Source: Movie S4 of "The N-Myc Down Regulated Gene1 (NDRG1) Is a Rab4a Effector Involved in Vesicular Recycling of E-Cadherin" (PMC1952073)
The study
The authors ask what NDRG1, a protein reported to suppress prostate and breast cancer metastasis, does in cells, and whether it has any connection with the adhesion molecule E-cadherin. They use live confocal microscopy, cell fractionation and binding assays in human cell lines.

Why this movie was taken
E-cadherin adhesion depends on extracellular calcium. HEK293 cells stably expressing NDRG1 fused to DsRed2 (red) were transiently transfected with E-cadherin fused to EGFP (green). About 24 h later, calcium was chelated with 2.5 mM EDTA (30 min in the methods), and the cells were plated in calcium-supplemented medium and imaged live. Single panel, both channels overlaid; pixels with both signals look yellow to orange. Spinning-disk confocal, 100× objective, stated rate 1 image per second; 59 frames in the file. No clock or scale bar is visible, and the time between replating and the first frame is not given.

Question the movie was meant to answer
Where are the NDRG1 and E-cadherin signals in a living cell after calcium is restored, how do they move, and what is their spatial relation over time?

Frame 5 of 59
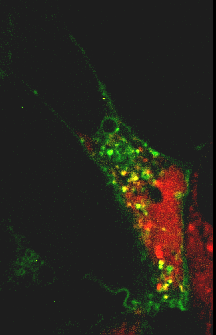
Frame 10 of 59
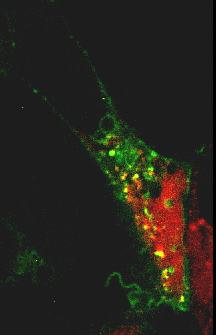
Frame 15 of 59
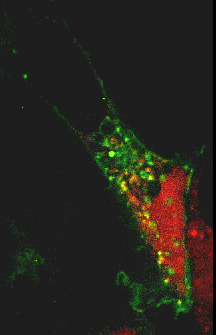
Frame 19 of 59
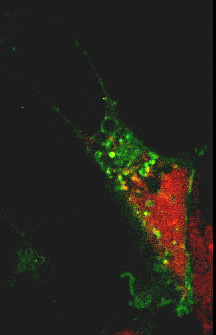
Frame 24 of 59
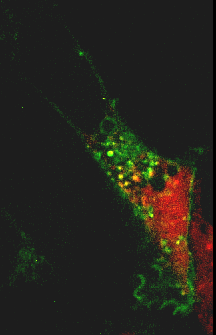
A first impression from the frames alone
Two large E-cadherin rings in turn move inward from the neighbour-facing side, the opposite of simple surface return. Seen: an E-cadherin compartment lies under the neighbour-facing membrane at frame 2 and becomes a ring farther in by frames 7-12. A second ring emerges in the same cytoplasm at about frames 29-32 and steps inward and toward the flank by frames 39-47. Neither has a strong NDRG1 coat. Established: calcium loss promotes E-cadherin internalisation, and recycling to the surface is expected after calcium is restored. Inference: the most traceable large E-cadherin compartments may be macropinosomes or early endosomes still carrying cargo inward, so uptake may continue during recovery while NDRG1 marks a different step. Two events in one optical section cannot set the net direction.

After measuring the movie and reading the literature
E-cadherin rings shuttle rather than move only inward
In one cell, two hollow compartments carrying the adhesion protein E-cadherin do move inward, but one of them had very probably just come from the interior and the other is first clear there, so the film does not show fresh uptake at the surface.

What would settle the question, a surface-only E-cadherin label, fluid dextran, endosome markers and 3D stacks, is not in this movie. Uptake is therefore untested. What can be tested is whether the two rings start at the membrane and travel inward, and for that start the film gives no clear case in 2 tracks, from one cell.

The rings are real. Each is a green shell about 9 px across around a dark centre from which NDRG1 is excluded, with no red rim above the cytoplasm. Inward moves also occur.

Ring 1 is already inside the cell in frame 1, about 14 px from the edge. In frame 2 it is at the membrane, the old place is empty and the new one filled, and it is the only strong green body in that cytoplasm. The dark hole in red, in frame 1, already lies close to the frame 2 place. If red is taken after green, this is the ring caught on its way out. The delay is likely but not proven: the hole leads on 8 of 11 large steps, and a test without tracking supports it in the lower cell but not near the nucleus. Against one identity, the green signal rises from 3649 to 6171 between these frames, and frame 1 looks more orange. Ring 1 then stays at a kink of the membrane for frames 2-5, leaves, comes back to 7 px, goes in to 18 px and fades. Net movement is +1.0 px, or +11 px without frame 1; neither differs from random direction (p=0.96, 0.46), with few steps.

Ring 2 sharpens at about 13-17 px from the edge, as a body entering focus would, then moves about 10 px mainly inward (p=0.09). It could be ring 1 returning. All green bodies pooled show no net direction (36 in, 34 out in the interior).

The likeliest account is to-and-fro transport of existing endosomes, inferred rather than shown. Early endosomes are known to move both in and out, though switching was infrequent in the nearest study opened (PMC3167862). E-cadherin uptake with fluid is published for other triggers (PMC8091128).

In the passages read, the paper describes return to the surface and no inward run; Figure 7 shows the green body at the edge without comment. No other movie carries E-cadherin. The film adds a caution against reading direction from single rings, not evidence of uptake during recovery.

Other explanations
1) New uptake at the membrane (macropinosome or early endosome) during recovery: about 13%. For: a ring with a dark NDRG1-free lumen leaves the edge; its green rises between f1 and f2; E-cadherin in macropinosomes is reported in other cells (cited in PMC8091128). Against: the only body present in f1 is interior; no cup, ruffle closure or pinching is seen; ring 2 is never seen joined to the edge. Needs f1 and f2 to be two bodies, or an unseen earlier uptake.
2) Docking at the membrane with exchange of cargo, then return: about 5%, untested. For: in f3 it touches the green membrane at a kink, and green is higher at f2-4 (6171-6911) than at f1 (3649). Against: no lasting loss on leaving (4827 at f6, 7602 at f7).
3) Mostly vertical motion or focus, with apparent lateral steps: about 7%. For: ring brightness varies about twofold, ring 2 sharpens in place. Against: ring displacements reach 13 px, more than the ring's width.
4) Bleed-through or fixed vacuole rims: rejected; the rings move and red is low where green is high.

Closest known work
Nearest opened: PMC3167862 (passages): tracked GFP-Rab5 early endosomes in HeLaM and RPE cells; long inward runs driven by dynein, outward tracks also counted; direction switching infrequent in their data (a point against my reading as a common event) but cited as documented elsewhere. Same kind of movement; differs in cargo, cell and no calcium recovery. PMC1952073 (passages): same movie, return to the surface only. PMC8091128 (passages): E-cadherin taken up with fluid after Rac1 activation in keratinocytes; excludes macropinocytosis there, cites macropinosomes in other cells (Bryant 2007, Paterson 2003, not opened). PMC1444913 (passages): calcium depletion internalises junction proteins. Other macropinosome papers found, not opened. Left as new: only the particular episode, one NDRG1-poor E-cadherin ring visiting the edge during calcium recovery.

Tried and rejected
Edge from green ridge plus red gradient, and the simple red edge, were pulled onto the ring lumen in early frames; replaced in a check. Whole-image registration of red was unstable because the cell changes shape. Pooled linking of a check used the poorer edge and was repeated in a check. Link-free channel-delay test: positive in one of two regions. Transferrin movie S3 searched by eye for similar rings: a few faint green bodies over dark lumens, too compressed to track.

